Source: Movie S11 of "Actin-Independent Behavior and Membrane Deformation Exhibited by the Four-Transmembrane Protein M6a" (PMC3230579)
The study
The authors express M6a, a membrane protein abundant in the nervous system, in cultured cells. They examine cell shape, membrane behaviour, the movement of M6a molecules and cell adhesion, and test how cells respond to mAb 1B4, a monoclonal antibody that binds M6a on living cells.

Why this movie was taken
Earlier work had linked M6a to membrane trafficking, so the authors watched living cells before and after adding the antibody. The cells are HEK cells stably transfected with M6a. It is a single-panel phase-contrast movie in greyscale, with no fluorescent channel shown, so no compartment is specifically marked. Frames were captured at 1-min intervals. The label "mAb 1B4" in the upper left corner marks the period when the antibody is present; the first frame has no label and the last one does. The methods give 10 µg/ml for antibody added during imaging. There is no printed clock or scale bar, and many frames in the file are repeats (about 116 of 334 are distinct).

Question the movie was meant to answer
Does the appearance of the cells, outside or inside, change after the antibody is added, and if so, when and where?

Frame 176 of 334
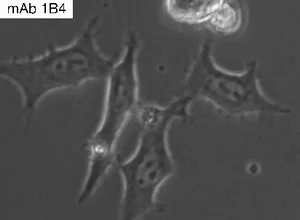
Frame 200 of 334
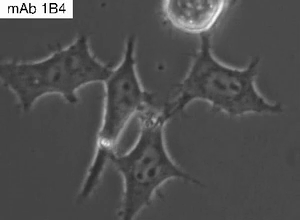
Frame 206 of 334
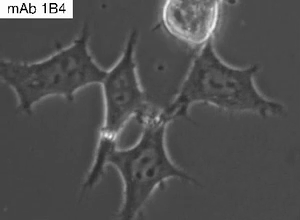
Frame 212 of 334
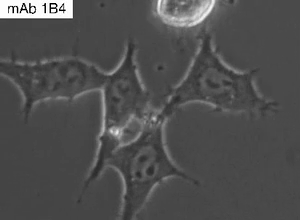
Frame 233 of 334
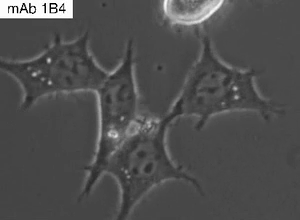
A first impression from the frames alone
Edges change from smooth arcs to spiky, broken outlines before the vesicles appear. Seen: in most unlabelled frames the concave free edges carry a smooth, continuous halo, with spikes mainly at tips. From the first labelled frames, and clearly at 190-209, short spikes and notches line these edges and the halo is thinner and beaded. This continues through about 313. My notes treated each spike as having a baseline precedent, but their number along stretches that had been smooth looks higher. Known: M6a is associated with filopodium formation in other work. Inference: antibody may trigger an early cortical actin response upstream of uptake. Focus shift and medium exchange are alternatives.

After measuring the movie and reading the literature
One cell's edge gets spikier under antibody
In one of the four cells of the group, the edges carry more short spikes and notches under antibody, but on its upper edge roughness was already rising before the antibody label, and with no control addition the cause is untested.

The tests that would show cause, a mock addition, control IgG and M6a with actin channels at fixed focus, cannot be run on this material. What can be said is narrower than the first reader's claim: in one of four cells, the leftmost, edges carry more notches under the antibody label.

The firmest evidence is that cell's lower edge. With a fixed threshold it carries 0.0 to 0.6 notches per frame before the label and 0.8, 1.9, 2.1 and 2.4 in successive periods after. The jump at the label is among the largest of 80 possible split points, and nothing like it occurs before. The notches also persist from minute to minute.

The upper edge, which the first reader stressed, is weaker. A first blind scoring gave 0.3 to 1.0 marks before and 3.2 after, but left out frames 146-170. A second, with them included, gave 0.2 early, 1.7 just before the label and 2.9 after. Frames 179-185 are no rougher than 164-170; the clearer rise comes at 191-200, some 5-8 min after the label, about when vesicles first show at 200-206. So neither a sudden onset nor a clear lead over the vesicles is established. The upper-edge rise fades by 221-257.

Other cells support it little. The right cell's lower edge is suggestive (blind 0.5 to 1.0, p=0.26), its upper-right edge unchanged, and the bottom cell shows no clear jump. The central cell jumps at the label but only back to its level in early frames of matching focus.

Focus did shift. A substrate speck fades through the unlabelled clip and recovers after the black splice, and halo width follows it. This explains the thinner halo, but not the leftmost cell's notches, which were few in the early, equally sharp frames.

The paper offers a possible cause: M6a tubules, mostly invisible in phase contrast, are consolidated by mAb 1B4. S7 shows tubules thickening and S4 shows isolated ones collapsing. Yet S7 has no sustained rise in edge-spike number. Spontaneous change in this cell, disturbance by the addition, and actin protrusion remain open.

For this movie the paper reports only intracellular enlargement, and its one figure of the experiment, Fig 8, shows no edge data. The source itself is the nearest known result. What is left as new is small: one HEK cell with more edge notches under antibody, cause untested.

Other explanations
1. Spontaneous change in this one cell (retraction, flattening) that began before the label: about 25%. For: upper-edge marks 0.2, then 1.7 before the label; falling halo brightness before it; only 1 of 4 cells. Against: lower edge is flat before (largest pre jump 0.07) and rises after.
2. Disturbance by the addition, or events in the unrecorded gap: about 20%. For: splice, field shift of 2-3 px, upper edge recovers. Against: lower edge keeps rising. No mock addition, so not excluded.
3. New actin filopodia or ruffling triggered by antibody (the first reader's inference): about 15%. For: the paper reports PIP3 ruffling after mAb in COS cells (Fig 4). Against: no actin marker in this movie; ruffles are not spikes.
4. Focus alone: about 5%. It explains the thinner halo, and probably the central cell's apparent jump, which only returns to its focus-matched early level. It does not explain the leftmost cell's notches, since frames 2-32 have fewer at the same focus.

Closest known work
Nearest, opened: PMC3230579 (the source). Same antibody and protein; it consolidates tubules, withdraws edges and sets off ruffling in COS cells. Left as new: only that 1 of 4 HEK cells in phase contrast shows more edge notches under the antibody label, with cause untested. 
PMC5611492 (opened, keyword passages): another anti-M6a mAb drives M6a uptake in neurons, with an HEK293 assay and isotype control; no edge spikes in the passages read. 
PMC8129562 (opened, keyword passages; references only): nothing on acute edge response. 
PMC6131581, PMC3197635 (abstracts only): filopodia by expression, not acute antibody.

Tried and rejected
Mask-based spike count: contaminated by shading, no rise. First traces for bottom and right cells wandered; retraced in a check. Upper-edge counts in cols 4-70 include a moving cusp; cols 4-50 used instead. First dust profile miscentred; redone in a check. Rejected: thin halo as an antibody effect. Withdrawn after the checks: an abrupt upper-edge onset at the first labelled frame, since late unlabelled frames score as high as 179-185 and the fixed threshold gives 0.0 at 176-188.

